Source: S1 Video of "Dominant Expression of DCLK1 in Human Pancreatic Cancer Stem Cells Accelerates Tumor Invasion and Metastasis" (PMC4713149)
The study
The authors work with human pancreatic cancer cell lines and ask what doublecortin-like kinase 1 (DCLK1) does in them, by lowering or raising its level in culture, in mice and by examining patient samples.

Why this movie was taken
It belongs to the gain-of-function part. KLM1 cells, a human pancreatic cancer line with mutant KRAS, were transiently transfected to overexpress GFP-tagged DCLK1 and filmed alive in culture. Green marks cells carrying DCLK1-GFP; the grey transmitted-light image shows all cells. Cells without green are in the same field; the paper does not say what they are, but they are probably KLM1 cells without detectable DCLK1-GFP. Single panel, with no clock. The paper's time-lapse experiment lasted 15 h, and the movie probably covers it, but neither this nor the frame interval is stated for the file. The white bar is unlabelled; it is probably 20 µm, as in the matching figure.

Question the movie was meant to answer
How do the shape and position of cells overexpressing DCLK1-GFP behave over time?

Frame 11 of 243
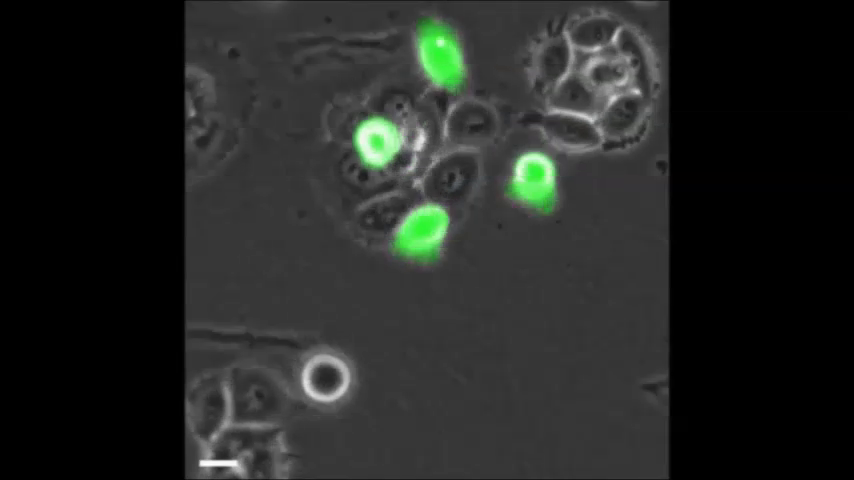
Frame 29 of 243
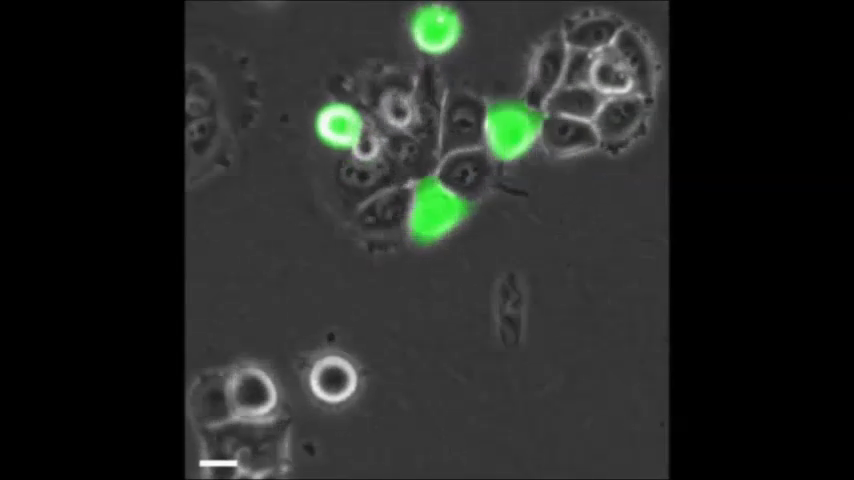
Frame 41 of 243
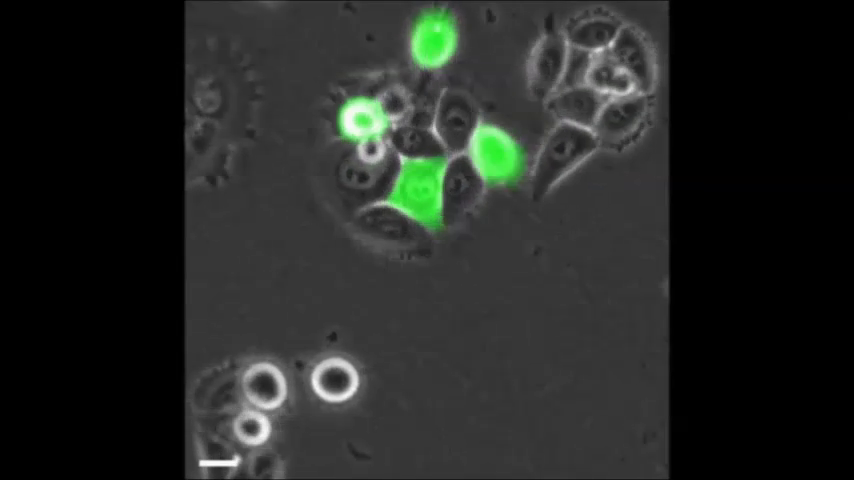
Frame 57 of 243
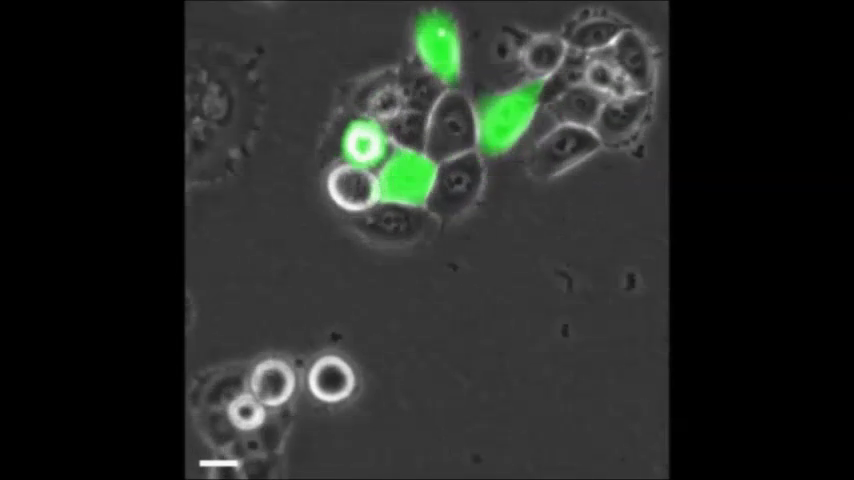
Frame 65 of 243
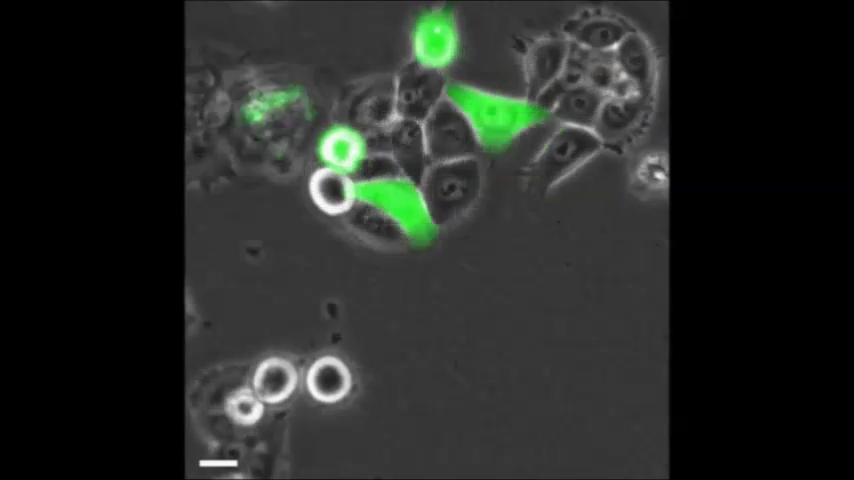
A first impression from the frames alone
A cell rounded for a long time breaks into grainy lobes, then gives rise to several flat, lasting cells. Seen: a flat cell is a smooth sphere from frame 11 to 71, is grainy and lobed at 77-90, shows two or more small ringed bodies at 93-104, and from 111 to the end is a stable cluster with straight bright borders and probably two or three compartments. Break-up like this is usually read as apoptosis, but the cluster neither shrinks nor detaches. Established: cells can leave a long mitotic arrest by slippage or by abnormal or multipolar division, often with violent blebbing; recovery from early apoptosis is also described. Inference: this is abnormal mitotic exit with survival. Scoring death from phase images alone would misclassify it.

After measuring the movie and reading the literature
Cell that seems to shatter instead spreads again
One cancer cell that stayed round for hours suddenly broke into bubbling lobes as if dying, but the pieces gathered into three attached compartments that were still in place at the end of the movie; whether they were healthy cells could not be tested.

Mitosis, apoptosis and viability cannot be tested here: nothing marks chromosomes, spindle or caspase. What follows is morphology, traced in full for one cell.

The observation is real. In the lower-left corner an unlabelled cell rounds up between frames 5 and 9 and stays a smooth bright sphere until frame 75. The file holds only about 81 distinct images, so this is 23 images. A bleb appears at 75; at 77-89 the cell is a grainy, many-lobed mass; at 93 two ringed bodies have condensed; by 105-107 a third, smaller compartment is walled off by a straight bright border; from 113 to 243 three compartments stay attached and flatten. I inspected each distinct image from 75 to 119. The cluster arises in place from the fragments, so neighbours moving in is excluded.

Four ordinary divisions in the same field keep cells round for about 2 to 6 images before a clean split, so this sphere lasts 4 to 10 times longer. Two corner neighbours round up by frames 29 and 41 and break up in the same image, 89. So 3 of 3 corner cells break up after long rounding, but only 1 of 3 can be followed into a lasting cluster; the other two leave bright clumps that may be partly dead. A fourth cell, round for 8 images, divides into two, one daughter staying round until about 117.

The best reading is prolonged mitosis with abnormal, blebbing exit and re-spreading, perhaps tripolar (about 0.65). Against 'several flat, lasting cells': the two larger compartments lack the nucleoli that neighbours show, the third is small and crumpled, and spreading is limited. Persistence and flattening are seen; viability, nuclei and later division are not. Incomplete or reversed apoptosis stays possible (about 0.2). Image-to-image change did not decide it, and the sphere's modest extra size is weak evidence for polyploidy.

The passages read in the paper describe only migration and amoeboid shape of green cells. Figure 5B shows the corner without comment. Its panels match frames 9, 87, 117, 183 and 215, uneven steps that do not fit one constant interval, so the round phase is only roughly 2.5-4 h.

The nearest known work is slippage after long arrest, with vigorous movement and survival, in Ras-activated fibroblasts; surviving spontaneous tripolar mitosis is described in MCF10A and prolonged multipolar metaphase in tumour lines. What is left is one unmarked example showing that apoptosis-like morphology did not end in loss of that cell's material.

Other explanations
1. Reversed or incomplete apoptosis (anastasis), or apoptosis during mitosis with attached remnants: about 0.2. For: grainy lobing, small third compartment, no visible nucleoli, little spreading, bright clumps left by the two neighbours. Against: footprint not shrunken, progressive flattening, no detachment over about 65 images.
2. Non-mitotic rounding from local stress, light or loss of adhesion, then re-adhesion: about 0.1. For: three adjacent cells affected, two breaking up in the same image. Against: at least 4 cells in the field divide normally; the final partition into compartments.
3. Two or more cells that had been stacked: about 0.03. Frame 1 shows one flat outline with one nuclear region; binucleation cannot be excluded.
4. Neighbours moved in while the lobed cell detached: about 0.02. Rejected by image-by-image continuity from 75 to 119.
5. Imaging or splicing artefact: not supported. Duplicates are uniform across the file and the changes are local.
Cause of the delay (transfection, illumination, tetraploidy, undetected DCLK1): cannot be told.

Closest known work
Nearest opened: PMC4562906 (passages). Ras-activated fibroblasts show prolonged mitotic arrest, vigorous cell movement and slippage into surviving multinucleate cells, separated from apoptosis by GFP-lamin A. Same: long rounding, vigorous movement, persistence, risk of confusion with apoptosis. Differs: primary cells, one multinucleate product rather than separate compartments.
PMC13325660 (passages): spontaneous tripolar mitosis in MCF10A, 99.4% of progeny surviving. Same: no drug, three products. Differs: cell type; no violent blebbing in the passages read.
PMC2289843 (passages): prolonged metaphase in multipolar mitosis of tumour cells; most finally exit. No blebbing in the passages read.
PMC6721694 (passages): polyploid cancer cells after heat stress survive and divide bipolarly or multipolarly.
PMC3006339 (opened for morphology words, none found): slippage versus death in mitotic arrest.
PMC5310529, PMC6170572 (abstracts only): recovery from apoptosis.
Left as new: only one unmarked example, in undrugged KLM1 cells, of apoptosis-like lobing followed by separate attached compartments.

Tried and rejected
Neighbour replacement: rejected by continuity. Automatic area tracking: unreliable once neighbours and the green cell touch the mask. Image-to-image change as a viability test: cluster medians 8.1, 9.4, 8.6 and 6.6 against 7.0-7.5 for a flat central-island region and 8-17 for the region below-left; no discrimination, since the background is flattened by compression and a green cell crosses the window. Larger sphere as evidence of tetraploidy: only about 1.4 times the volume. Survival of the two neighbours: not traceable, with bright clumps that may be dead material. A real clock from Fig 5B: uneven spacing. DCLK1 as cause: no evidence; no visible green in the cell, and the one search on DCLK1 and mitotic arrest gave no direct precedent among its results.

